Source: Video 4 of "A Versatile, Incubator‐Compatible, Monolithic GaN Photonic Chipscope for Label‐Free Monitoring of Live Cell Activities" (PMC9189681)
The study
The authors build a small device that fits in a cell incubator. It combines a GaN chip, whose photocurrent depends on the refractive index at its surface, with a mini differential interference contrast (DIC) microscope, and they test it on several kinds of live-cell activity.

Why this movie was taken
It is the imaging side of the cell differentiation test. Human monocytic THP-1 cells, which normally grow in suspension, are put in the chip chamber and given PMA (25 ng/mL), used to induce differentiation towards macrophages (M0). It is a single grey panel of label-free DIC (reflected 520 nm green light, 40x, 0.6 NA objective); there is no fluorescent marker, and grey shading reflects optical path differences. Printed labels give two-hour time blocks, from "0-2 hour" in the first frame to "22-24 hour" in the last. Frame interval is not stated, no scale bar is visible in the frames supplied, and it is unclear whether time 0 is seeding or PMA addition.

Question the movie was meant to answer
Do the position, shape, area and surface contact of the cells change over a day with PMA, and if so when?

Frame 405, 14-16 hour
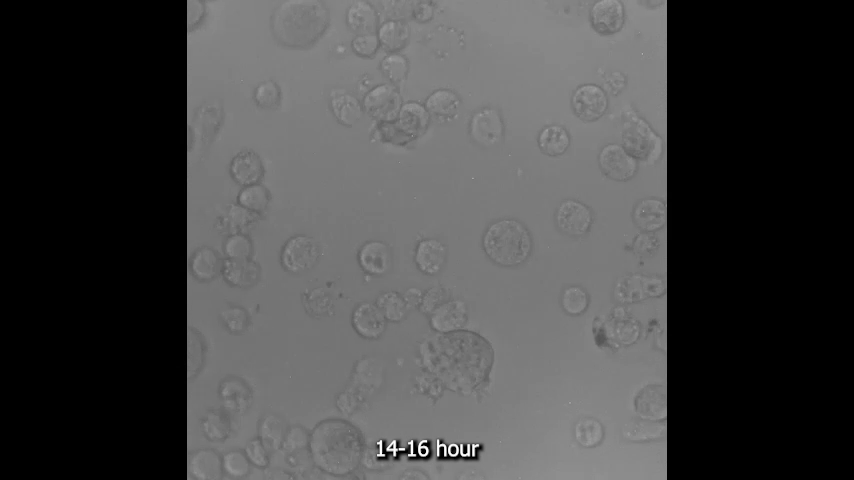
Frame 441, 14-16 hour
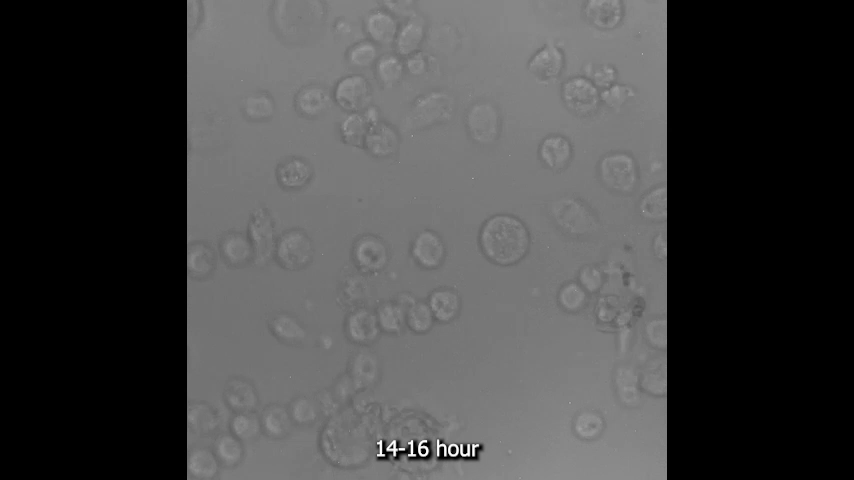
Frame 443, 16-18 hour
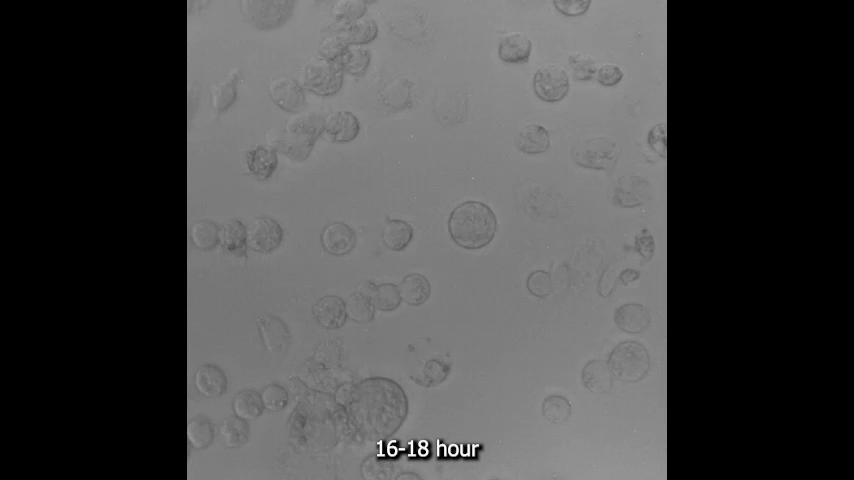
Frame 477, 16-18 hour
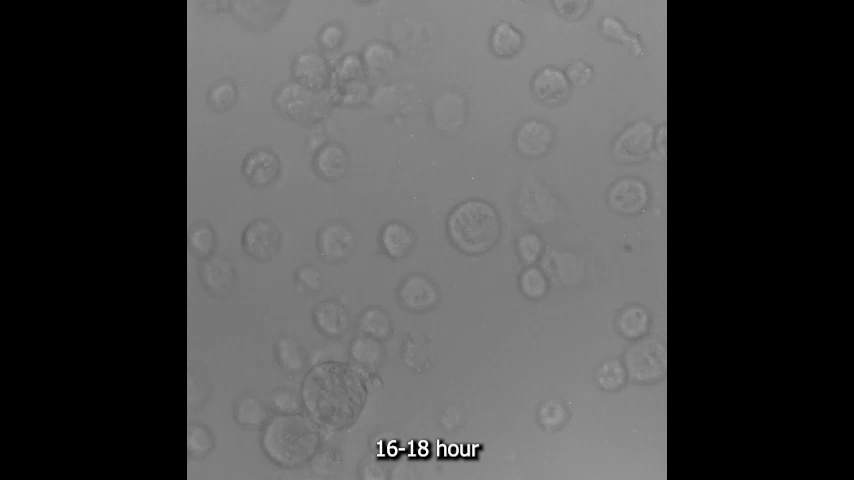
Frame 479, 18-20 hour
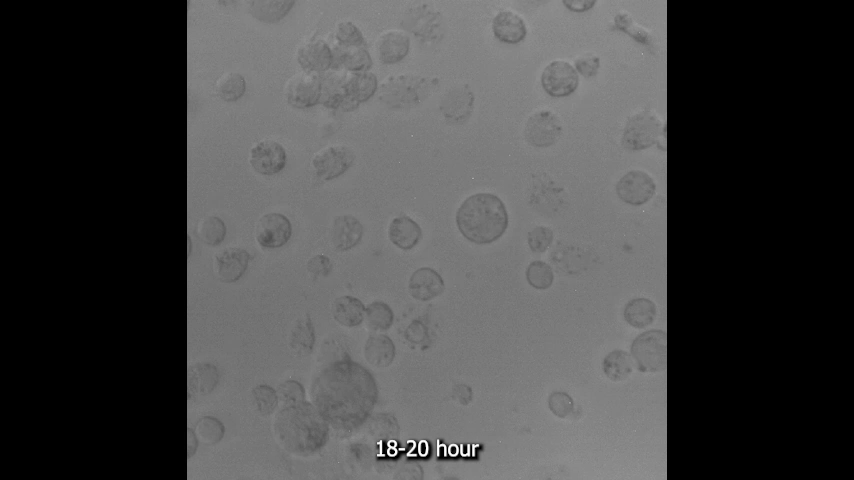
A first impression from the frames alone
A stretched THP-1 cell may snap its tail and leave a small fragment behind. Seen: at frame 433 the cell has a round head and a thin tail about two head-diameters long with a knobbed end. At frame 441 the head is a short oval, and a separate small body lies off its end along roughly the former tail line. By frame 443 the cell is pointed and the small body is no longer obvious. My notes recorded only that the cell shortened. Established: migrating leukocytes can leave membrane or cytoplasmic pieces when the rear stays stuck. Inference: the tail tip gripped the chip more strongly than the tail could bear, giving local strong adhesion without spreading. The tail may instead still be joined to the body by a thread too thin or defocused to see.

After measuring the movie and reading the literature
A probing cell arm, not a snapped tail
One human monocyte turning into a macrophage seems to lose the tip of its tail, but frame by frame the "tail" points the way the cell is moving, and the video cuts to another recording before anyone could see whether its knobbed tip really came off.

The test that would settle this finding cannot be run: the recording is cut just after the last useful frame. The first reader saw one THP-1 cell with a long tail at frame 433, a short cell with a separate body at 441, and no body at 443, and proposed that a stuck tail had snapped.

The stills are described correctly. At 433-435 a knob-ended process is continuous with the body; at 441 a bright knob lies beyond a dim gap in which no thread can be detected. The process is not a rear tail, however. With the thin process removed from the measurement, the body moves toward it in 8 of 8 steps between 425 and 441, and the rear edge advances 29 pixels, while four of five neighbours shift by at most 3. Nor was a fragment left where the tip had been: the signal there falls to background by 437. The outermost bright end is then about 42 pixels away. I cannot tell whether the arm swung, was replaced by a new one, or lost its knob; a path at 437 is only just above blank field, and the dim bridge at 439 stops at the knob's dark rim.

The cell supplies one control. At 423 an earlier knob also looked detached; at 425 its path was above blank again, and by 427 it was gone. A gap in this video is thus weak evidence of separation. Against me, the gap at 441 is the largest measured.

The knob's disappearance is a cut. Between 441 and 443 the label, brightness and focus change, and cells are displaced by differing amounts. Afterwards, what is probably the same cell extends another knob-ended process into the aggregate.

Drifting debris remains a rival, because one small body crosses this area independently. In Movie S5 one bridged pair separates with no obvious fragment; the three fibroblast movies are not fair tests.

The paper neither reports nor shows the event in the text searched, in Figure 6, or in the supplement. Monocyte protrusions that are rapidly reoriented and resorbed are already described, with a warning that flat projections mislead. For this single cell I favour ordinary exploration by a front process, about 73%; true pinching-off of its knob stays possible, about 12%. Cause, adhesion and mechanism are untested. Uncut imaging at shorter intervals with a membrane label would decide it.

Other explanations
1. The knob of the front process truly pinches off between 435 and 441: about 12%. For: clear gap and compact knob at 441 with contrast like the attached knob at 435 (1121 against 1226); failed continuity at 439; a 42 px jump also fits a freed body. Against: the 437 path is just above blank; 439 has a partial bridge; the same look at 423 was transient.
2. The first reader's version, a stuck rear tail snaps: about 3%. Against: process at the front in 8 of 8 steps; nothing left at the old tip.
3. Drifting debris or a small cell touched by the process: about 10%. For: one separate small body crosses the same window at about 20 px per step, 435-441. Against: knobs sit on the end of a joined process at 433 and 435.
4. The cut explains the loss at 443 (near certain), not the gap at 441. Remaining 2%: unspecified.

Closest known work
Nearest opened: PMC4848558 (passages). Human blood monocytes on planar surfaces move with prominent protrusions that are rapidly remodelled, reoriented and resorbed, with little surface contact, and a flat projection misleads. Same: changing, resorbed monocyte protrusions. Differs: primary cells, chemoattractant, fluorescence, curved sheets rather than a knob-ended arm. Left as new: at most the knobbed shape in one PMA-treated THP-1 cell.
PMC5614560 (passages): HL-60 pseudopods extend, retract and help turning; other cell type.
PMC10585809 (passages): vesicles shed from RAW264.7 filopodial tips; bears on true shedding, but uses electron microscopy and isolated vesicles.
Openings only: PMC9950420, PMC10397319 (migrasomes on trailing fibres); PMC3808352 (neutrophil tail retraction defect).

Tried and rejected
Whole-frame registration for drift locked onto fixed-pattern spots; replaced by tracking neighbours. Body positions at 433 and 435 in a check were estimated by eye; replaced by automatic ones (a first attempt failed). A path test for a thread at 441 found none, but it also fails at 423, so it does not prove separation. My earlier statement that the tip demonstrably swung is withdrawn: replacement or a freed knob also fit. Even frames and frames after the cut were unavailable.

